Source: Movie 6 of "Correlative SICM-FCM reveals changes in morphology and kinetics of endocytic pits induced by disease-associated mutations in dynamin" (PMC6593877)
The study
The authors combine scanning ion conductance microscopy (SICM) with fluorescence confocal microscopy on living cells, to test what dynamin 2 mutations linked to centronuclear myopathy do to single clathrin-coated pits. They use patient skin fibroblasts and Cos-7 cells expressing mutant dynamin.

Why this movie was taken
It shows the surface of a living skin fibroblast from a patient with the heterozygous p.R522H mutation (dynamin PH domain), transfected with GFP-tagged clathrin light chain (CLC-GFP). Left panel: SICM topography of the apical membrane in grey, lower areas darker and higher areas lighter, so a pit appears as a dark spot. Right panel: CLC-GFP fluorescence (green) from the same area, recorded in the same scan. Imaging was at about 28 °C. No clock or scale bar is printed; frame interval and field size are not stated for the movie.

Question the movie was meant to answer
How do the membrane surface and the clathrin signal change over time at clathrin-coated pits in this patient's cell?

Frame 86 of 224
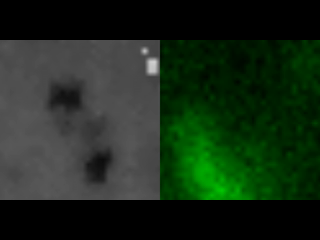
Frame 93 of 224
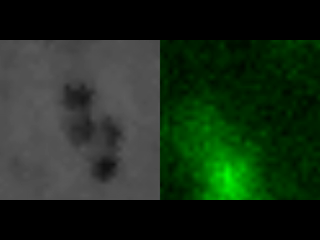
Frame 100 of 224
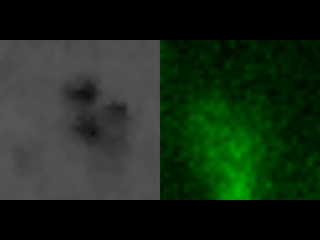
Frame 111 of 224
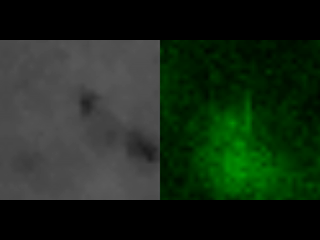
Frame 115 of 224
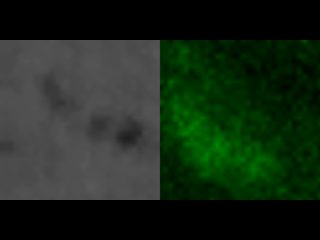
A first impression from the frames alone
Clathrin is often strongest over flattened membrane, with open pits at the patch margin. After correcting for the offset by eye, the brightest clathrin repeatedly falls on a shallow site rather than the deepest pit: on the groove left by the middle pit at 83, between its remnant and the lower pit at 86, over the shallow basin at 108-111, and over the flattened upper groove at 118. At 111 the deep new outer pit and the upper pit lie toward opposite margins of the clathrin mass. In other cells, pits can bud from the edges of flat clathrin plaques, so this cluster may be a plaque whose margin curves and flattens repeatedly. Blur from neighbouring coats could move the peak to the middle of a row, but at 118 the peak is at one end. The deep, bright single pit at 186 shows that the inverse relation is not general.

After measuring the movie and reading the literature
Clathrin stays where crowded pits have flattened
In one pit cluster of one patient's cell, clathrin stayed above background at all 8 sites that were flat one scan after a pit there was last seen, and its brightest point sometimes lay over nearly flat membrane; whether this is lingering or returning pit coats or a flat clathrin patch cannot be told from the movie.

Does clathrin in this cluster sit mainly over flat membrane, with open pits at its edge, as a plaque would predict? The flat-site clathrin is real in some scans. The margin rule is not shown, and the plaque is undecided.

Two cautions come first. A wrong-time control went against my earlier reading: pit positions from five to eight scans before improve the fit as much as those from the scan just before, so the movie does not show that the extra light is a just-closed coat. And all of this is one cluster in one cell.

The movie holds 63 scans. Isolated late pits show that green is displaced about 31 px left and 22 px down. With that fixed, clathrin outlines follow the pits, although the bottom of the topography is lost.

Of 11 scans in frames 83-118, the clathrin peak lies clearly over shallow membrane in three (100, 104, 111) and as one of two equal peaks at 118. At 86 and 93 it lies 12-14 px from the deepest pit, and at 108 beside a moderate one; 83 and 90 are at the field edge. Pit depth and clathrin show no significant inverse trend (n=37, p=0.15).

The test the first reader asked for gave a mixed answer. Coats only at open pits explain most of the signal in 9 of 11 scans but fail at 100 and 118. Sites open one scan away repair those two, far better than random sites, but only 5 of 34 scans overall show such an advantage. One free blob fits about as well.

A direct event count is clearer. Where a pit was lost between scans, 10 of 11 sites, and 8 of 8 that were truly flat, kept clathrin above matched flat points, with no median fall. Before opening, 7 of 9 were already above control. Light from neighbours may contribute to both.

Clathrin that precedes and outlasts pits, and pits re-opening in place, are known on the apical surface of COS-7 cells (PMC5953504), but there clathrin dropped during closure. Plaques have been found on adherent rather than free surfaces (PMC2731173). The source paper's sections show flat coats in R522H about as common as in control. These favour a hot spot of repeated pits over a plaque, about two to one, without settling it.

Seen: clathrin stays at sites that flatten. Untested: whether it is a lingering coat, a new one or a flat lattice, and whether the mutation matters; bright clathrin over flat membrane also occurs in R465W and, poorly registered, in healthy cells.

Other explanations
1) Flat lattice or plaque, about 25%. For: clathrin does not fall when pits flatten, old sites help as much as recent ones, and open pits plus one free blob fit about as well as added sites (118: rms 11.8 vs 10.3; 100: 10.0 vs 8.9). Against: peaks at 86 and 93 (and weakly 108) lie near open pits; no margin rule measured; plaques and hot spots were not found on free surfaces of cells in PMC2731173; Fig 4D shows flat coats in R522H about as frequent as in control. Those cells or images are not this cluster, so the plaque is not refuted.
2) Blur of coats at open pits only, about 13%. For: R2 0.67-0.92 in 9 of 11 window scans; equal coats predict the peak within 8 px at 108 and 111. Against: fails at 100 and 118; at 104 the peak is 25 px from the prediction.
3) Registration error or field clipping, about 12%. For: the 22 px shift hides the bottom of the topography; 83, 90 and 100 are at that edge. Against: offset agrees in isolated-pit scans; the upper site at 118 survives +-9 px.

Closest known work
Nearest, opened at passages: PMC5953504, AFM plus confocal in COS-7. Clathrin precedes invagination by about 34 s and outlasts closure by about 39 s; over 10% of pits re-open within 13-113 nm, likened to hot spots; membrane swelling at closure resembles the bright bump at 122. Same: clathrin over flat membrane between openings. What is left as new: a multi-pit cluster in a patient fibroblast in which clathrin did not fall at 11 lost-pit sites (median ratio 1.00) rather than dropping to about 39%, with neighbour blur unresolved.
PMC2731173 (opened at passages): pits, hot spots and plaques; plaques on adherent surfaces. PMC9576739 (opened at passages): flat lattices with subdomains of different curvature, no live topography. PMC5511353 (abstract only): plaques associate with pits. PMC6593877: source.

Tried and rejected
Free per-scan registration (unstable; a first version gave no output). Equal- and depth-weighted coats at open pits (miss the peak by 20-60 px in many scans, inside and outside the window). Claim that the extra light is specific to the last scan's pits: withdrawn after the wrong-time control. Sites from +-3 scans: up to 12 components, not relied on. Fig 3E could not be matched to scans; scan time is not stated for the movie, so no lags in seconds. Not possible here: measured point-spread function, replica microscopy of this cluster, a matched healthy cluster.

